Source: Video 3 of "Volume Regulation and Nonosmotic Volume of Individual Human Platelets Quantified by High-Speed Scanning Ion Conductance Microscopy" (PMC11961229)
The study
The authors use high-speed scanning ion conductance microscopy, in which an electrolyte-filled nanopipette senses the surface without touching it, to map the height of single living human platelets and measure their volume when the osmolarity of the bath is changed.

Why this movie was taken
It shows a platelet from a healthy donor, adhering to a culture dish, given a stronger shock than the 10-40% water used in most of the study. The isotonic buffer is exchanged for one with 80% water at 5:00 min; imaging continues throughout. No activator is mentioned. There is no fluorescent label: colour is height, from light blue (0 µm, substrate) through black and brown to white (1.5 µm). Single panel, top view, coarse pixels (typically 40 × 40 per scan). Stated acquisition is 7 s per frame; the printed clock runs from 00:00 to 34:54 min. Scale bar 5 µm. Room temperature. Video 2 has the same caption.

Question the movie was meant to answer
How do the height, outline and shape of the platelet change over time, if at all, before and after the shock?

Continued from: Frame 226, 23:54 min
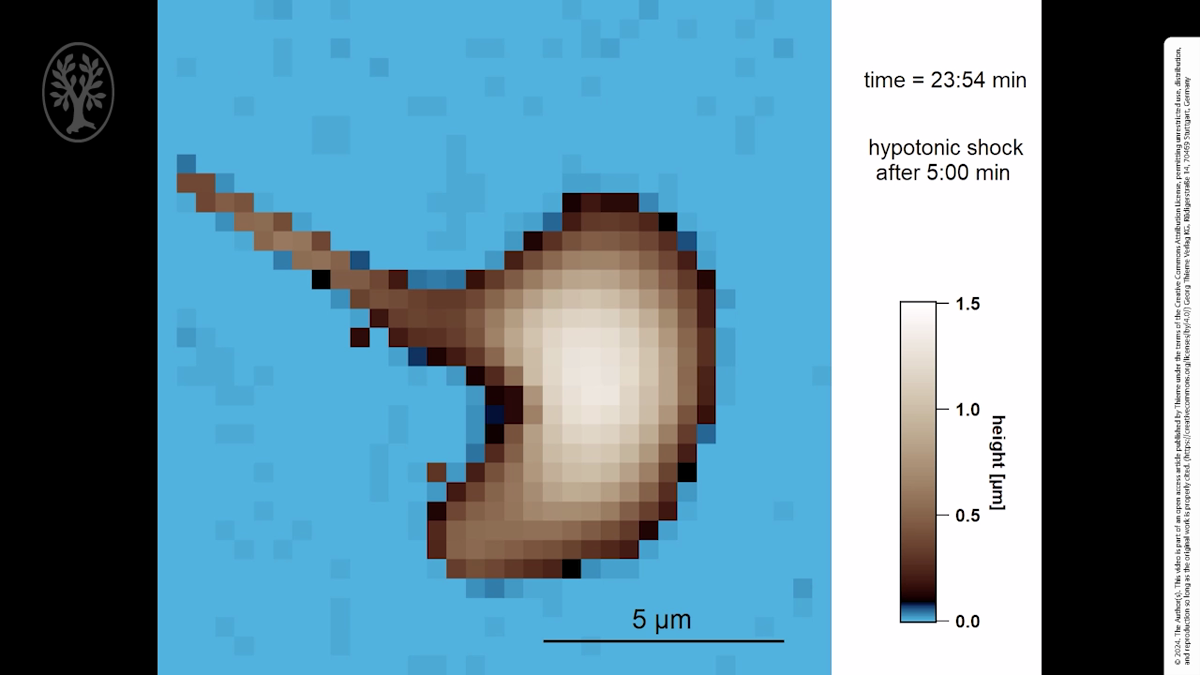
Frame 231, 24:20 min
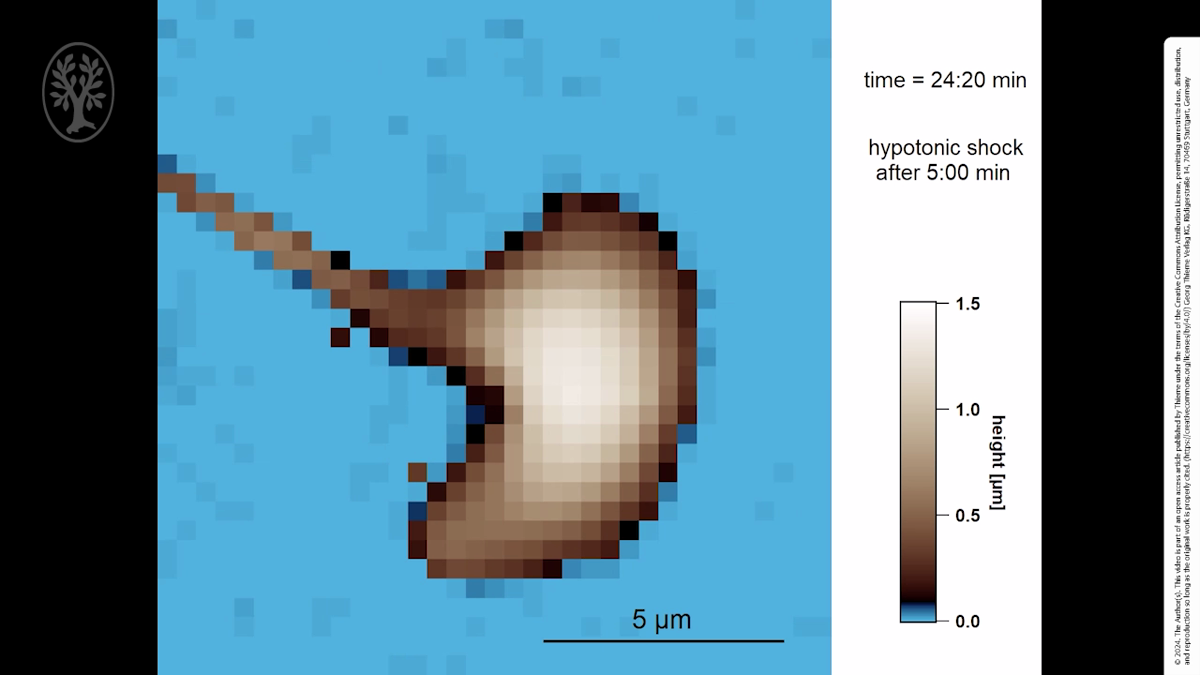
The platelet holds its swollen, partly retracted shape over these 26 s. The cell, its process and both small spots beside the notch shift together by one pixel (0.4 µm), which points to drift rather than crawling. Allowing for that, the notch rim neither recedes further nor re-spreads, and its membrane is still only about 0.1 µm high. The retraction has therefore paused, perhaps because remaining attachments balance the cortical tension on the rim.

The dome stays near 1.3 µm, so there is no sign of further volume recovery, renewed swelling or lysis. The spots have kept their places relative to the cell for almost a minute, making scan noise less likely and favouring short spikes or retraction fibres, although their links to the cell remain unresolved.

The process shows no growth beyond the drift, but it now reaches the edge of the scanned area, so any later advance of its tip could go unseen.

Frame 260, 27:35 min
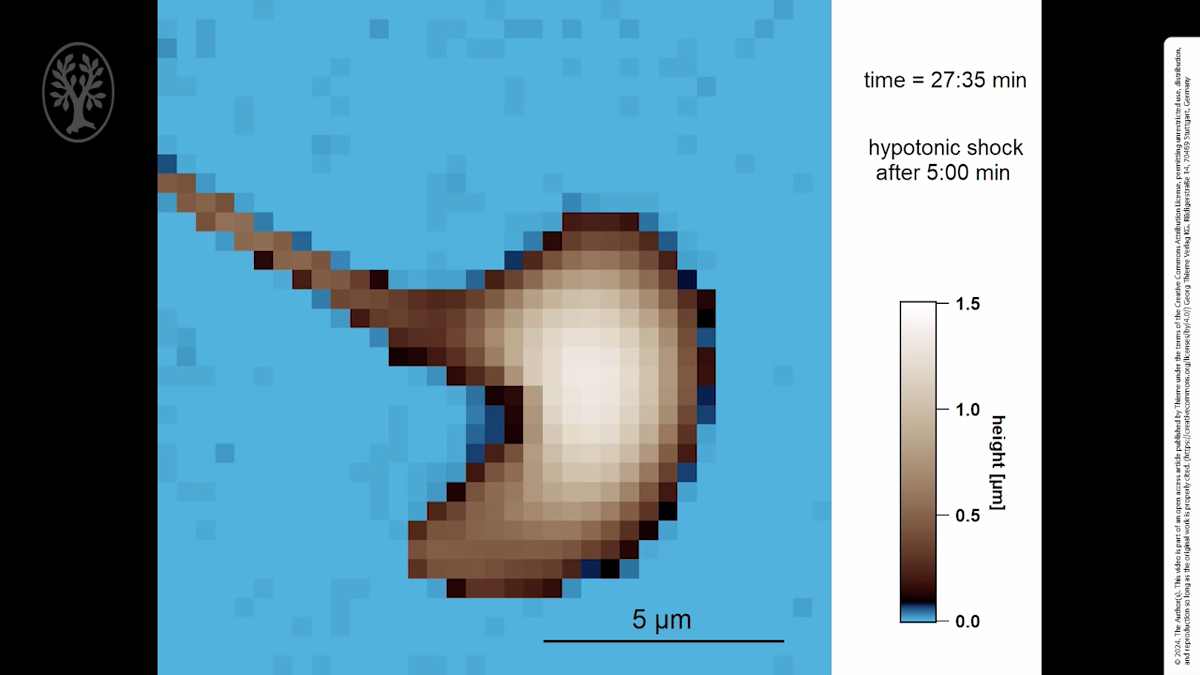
The platelet stays swollen for another three minutes while its notch rim gives way once more. Between 24:47 and 25:15 the rim recedes by a further 0.3 µm or so relative to the far margin, then holds. A strip below 0.1 µm along it may be residual thin membrane or partly covered pixels. Retraction therefore comes in steps, as if attachments let go one after another under cortical tension, although coarse sampling could sharpen the steps.

The dome stays near 1.3 µm more than 22 minutes after the switch to 80% water and the volume near 24.5 µm³, so the membrane still holds a gradient-supporting balance or, if slightly leaky, remains stable.

Both small spots beside the notch disappear. The one near the lower lobe's tip is last seen at 25:15; the one below the process's root fades and is last seen at 26:12. Both have vanished before and come back in the same places, so they have more likely slipped between scan points as the sample drifts than been withdrawn. The process persists at about 0.5-0.6 µm high, but its tip lies at or beyond the scan edge.

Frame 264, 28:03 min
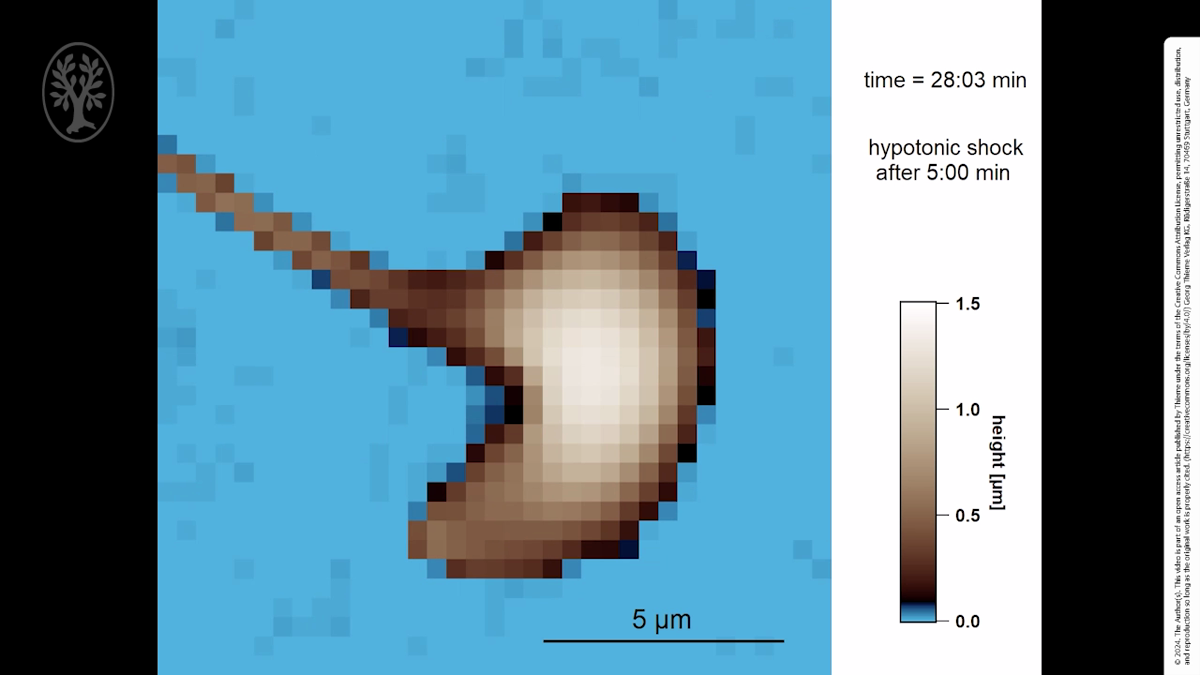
The platelet stays in its swollen, partly retracted state, with no measurable change over these 28 s. Cell body, notch and process all shift together by one pixel (0.4 µm), as expected from drift of the sample or stage; a crawling cell would be more likely to advance one margin ahead of another. The dome remains near 1.3 µm, 23 minutes after the switch to 80% water, so ion and water fluxes still balance at the larger volume, with neither further recovery nor lysis.

The notch rim keeps its place relative to the dome and its fringe below about 0.1 µm, so its retraction is still stalled, and the small spots beside it have not returned. The process keeps its angle and its height of roughly 0.4-0.5 µm, so it has neither collapsed nor visibly been withdrawn, though its tip remains out of view. A slight rise at the lower lobe's tip is within pixel-to-pixel variation.

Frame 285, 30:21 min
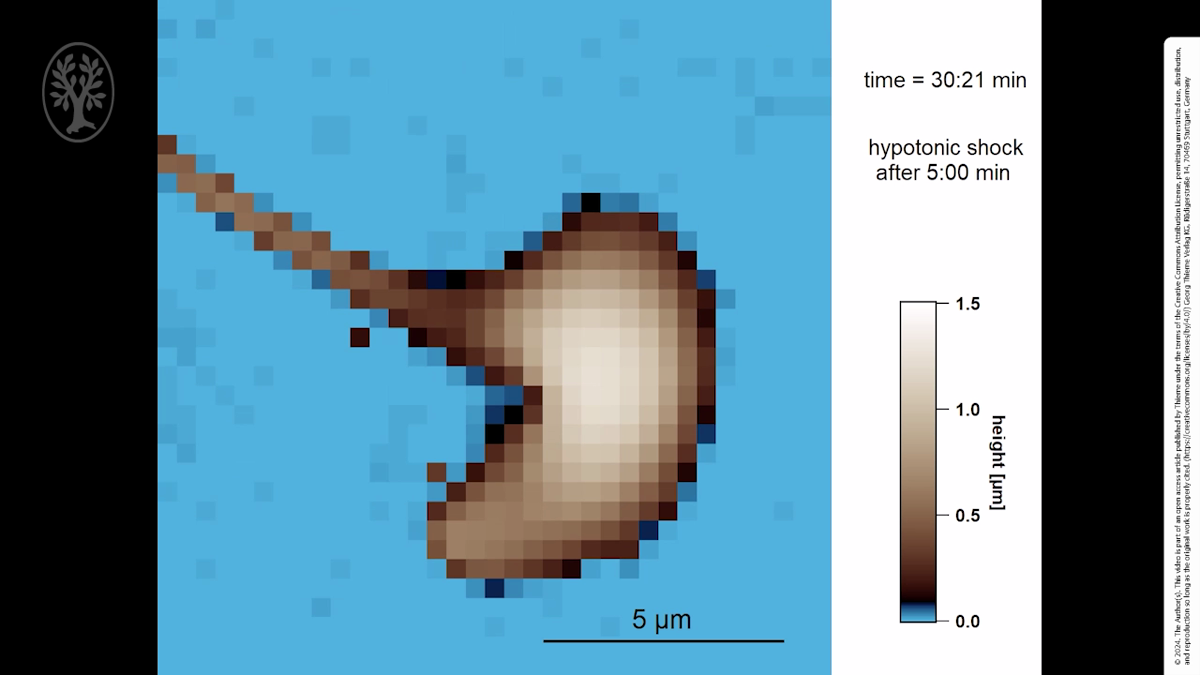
The platelet stays swollen but begins to flatten slightly, with height passing toward the lower lobe. The dome eases from about 1.33 to 1.25 µm while the lower lobe rises from roughly 0.5 to 0.6 µm, so cytoplasm is probably shifting within the cell. The volume in view also falls by about 4%, to 23.4 µm³, and the cell body's footprint narrows a little. This could be the start of slow further volume loss, but some material may have moved into the part of the process beyond the scan edge. There is still no sign of lysis 25 minutes after the switch.

The two small spots show again by 28:58, below the process's root and beside the lower lobe's tip, and persist to 30:21. They return to the same places, the same distance apart, which again favours lasting thin spikes or fibres fixed to the dish that the coarse scan can miss, though regrowth is possible.

The notch rim moves by little more than 0.1 µm, so its retraction is nearly stalled. The process keeps its line and height, with its tip still out of view.

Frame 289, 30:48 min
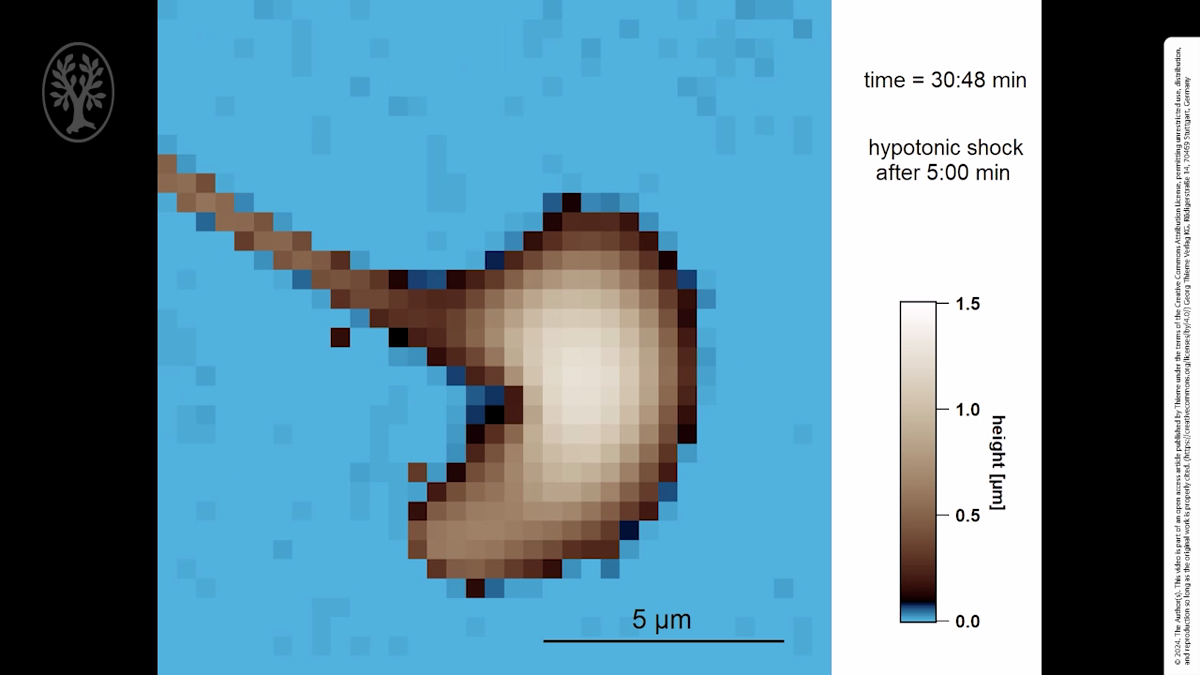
The platelet stays in its swollen, partly retracted state, with no measurable change in shape over these 27 s. Body, notch, process and both small spots shift together by one pixel (0.4 µm). Because every margin moves equally, this is better explained by drift of the sample or stage than by crawling.

The dome holds at about 1.25 µm and the lower lobe at about 0.6 µm. The volume in view is within 1% of that at 30:21, but so short an interval cannot tell a steady state from the slow decline of the preceding minutes. Nearly 26 minutes after the switch there is no collapse to suggest lysis.

Both spots keep their places relative to the cell, which supports lasting spikes or fibres, though their links to the cell remain unresolved. The notch rim has neither re-spread nor receded, so cortical tension and the remaining attachments probably still balance there.

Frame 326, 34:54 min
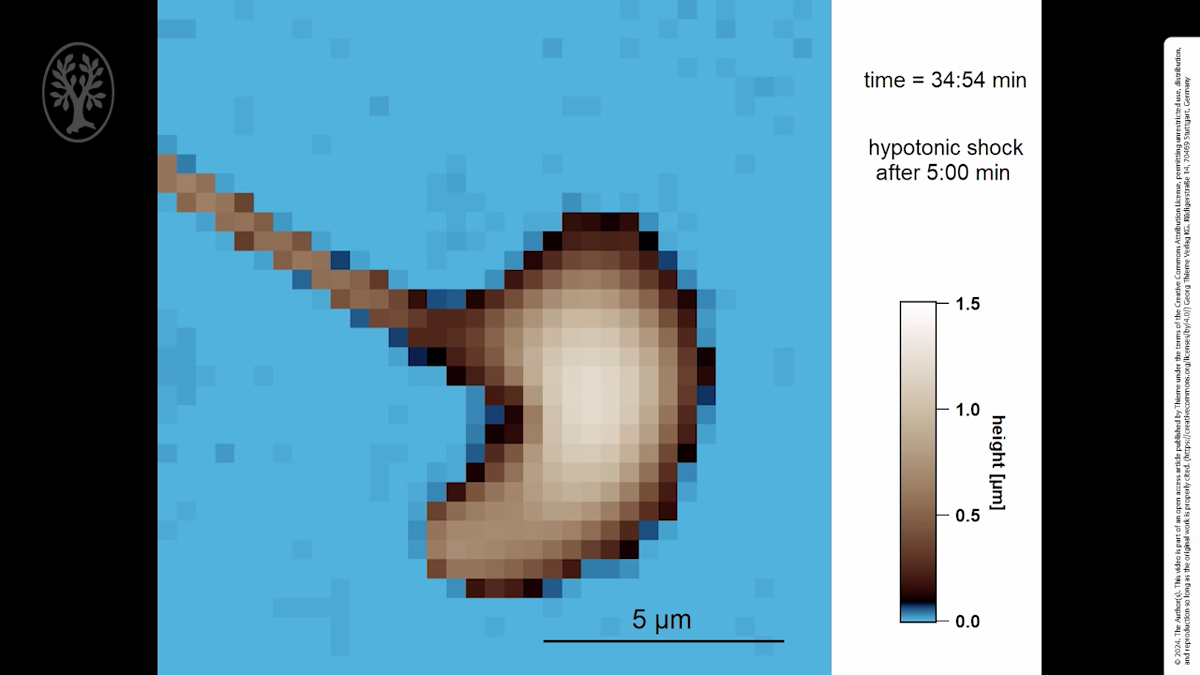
The platelet ends the recording still swollen, but it has been slowly losing height and visible volume. Almost 30 minutes after the switch to 80% water, its dome has eased from 1.25 to 1.20 µm, between the peak of at least 1.5 µm and the resting 0.7 µm. The volume in view falls from about 23 to 22 µm³, still nearly twice the resting value. Renewed water and ion loss would explain this, although growth of the process beyond the scan edge could hide part of the missing material. A slow, smooth decline without collapse argues against gross lysis, but height alone cannot exclude a small leak.

The lower lobe rises further, from about 0.6 to 0.65-0.7 µm, as the dome falls, so cytoplasm is probably still shifting along the cell, perhaps under cortical contraction. The body's footprint narrows slightly, mostly at its upper pole. The notch rim keeps its distance from the far margin, so its retraction remains stalled. The process keeps its line and is about 0.55-0.65 µm high.

The spot beside the lower lobe's tip is gone by 32:10 and the fainter one below the process's root by 32:37. This fits thin spikes or fibres that the scan intermittently misses, though withdrawal remains possible.

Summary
This spread, adherent platelet behaves as an osmotic compartment: water entry raises its free upper membrane while cytoskeleton and adhesions constrain its base. In isotonic buffer its thin sheet, 0.7 µm mound and notch stayed stable until 04:45, at about 11.5 µm³. By 05:12, about 12 s after the switch to 80% water, it was swelling; separate rises merged into one dome by 05:41. At 06:06-06:57 the dome reached at least 1.5 µm, where the height scale saturates, and the volume about 33 µm³, nearly three times rest. By 09:31 it had fallen to 1.2 µm and 25 µm³, probably through ion and water loss (regulatory volume decrease). The volume then held for about ten minutes. The dome crept up to 1.3 µm around 24-28 min without a volume gain, then sank to 1.2 µm by the end, as the volume in view eased to 22 µm³. There was no collapse.

From about 07:23 the pointed lobe showed a thin process, roughly 5 µm long by 21:36 and later beyond the scan edge. The notch rim retracted in steps, mainly at 22:59-23:54 and by 25:15. Across the whole recording the cell body's footprint shrank by about a quarter, mostly on the notch side and at the upper pole.

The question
The movie answers this clearly for this platelet's height and shape, partly for its outline. Before the shock, all three were steady (00:00-04:45). Afterwards, height more than doubled (05:12-06:57), partly recovered (09:31), then stayed at 1.2-1.3 µm, well above baseline (to 34:54). Shape changed from a flat sheet with an off-centre mound to one broad dome. The outline changed little during swelling; later it gained a process, lost area beside the notch and narrowed. One-pixel drift limits small edge measurements, the maps shown are about 26 s apart, and the process tip leaves view. In the companion recordings, a second platelet given 80% water also swelled, recovered partly, extended processes and narrowed; one given 40% water returned to its resting volume by about 10 min and grew no process in 43 min. This links the late changes to the strong shock, but with so few cells and no unshocked control it is not proof, and the mechanism of recovery is not identified.

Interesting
1. Recovery stops early. Volume holds at 2.2 times rest from 09:31 to about 20 min, then drifts down by roughly a tenth, part of which may be material in the process beyond the scan edge. I am confident of the plateau, less so of the late decline, and unsure of the cause: exhausted ion efflux or a stable leak. Test with blockers of volume-regulated anion or K⁺ channels, a membrane-impermeant dye, and return to isotonic buffer.

2. A process grows while volume is steady. It starts toward an earlier isolated low spot, then passes it; the spot and a second one near the lower lobe's tip keep reappearing in fixed places, like anchored fibre tips. The process may be an actin-driven filopodium, perhaps from shock-induced activation, or an existing fibre lifting into view; in the second 80%-water platelet, processes rose from thin threads present before the shock. I am fairly confident that it lengthens, but unsure of its nature. Test with live actin labelling, calcium imaging and an actin polymerisation inhibitor, including unshocked controls.

3. The swelling summit forms about 1.2 µm from the resting mound, over formerly thin sheet. Cortical attachment may be weaker there, or the canalicular system may swell. I am confident of the shift, with low confidence in either cause. Test with membrane and actin imaging, local stiffness mapping, and electron microscopy of cells fixed during swelling.

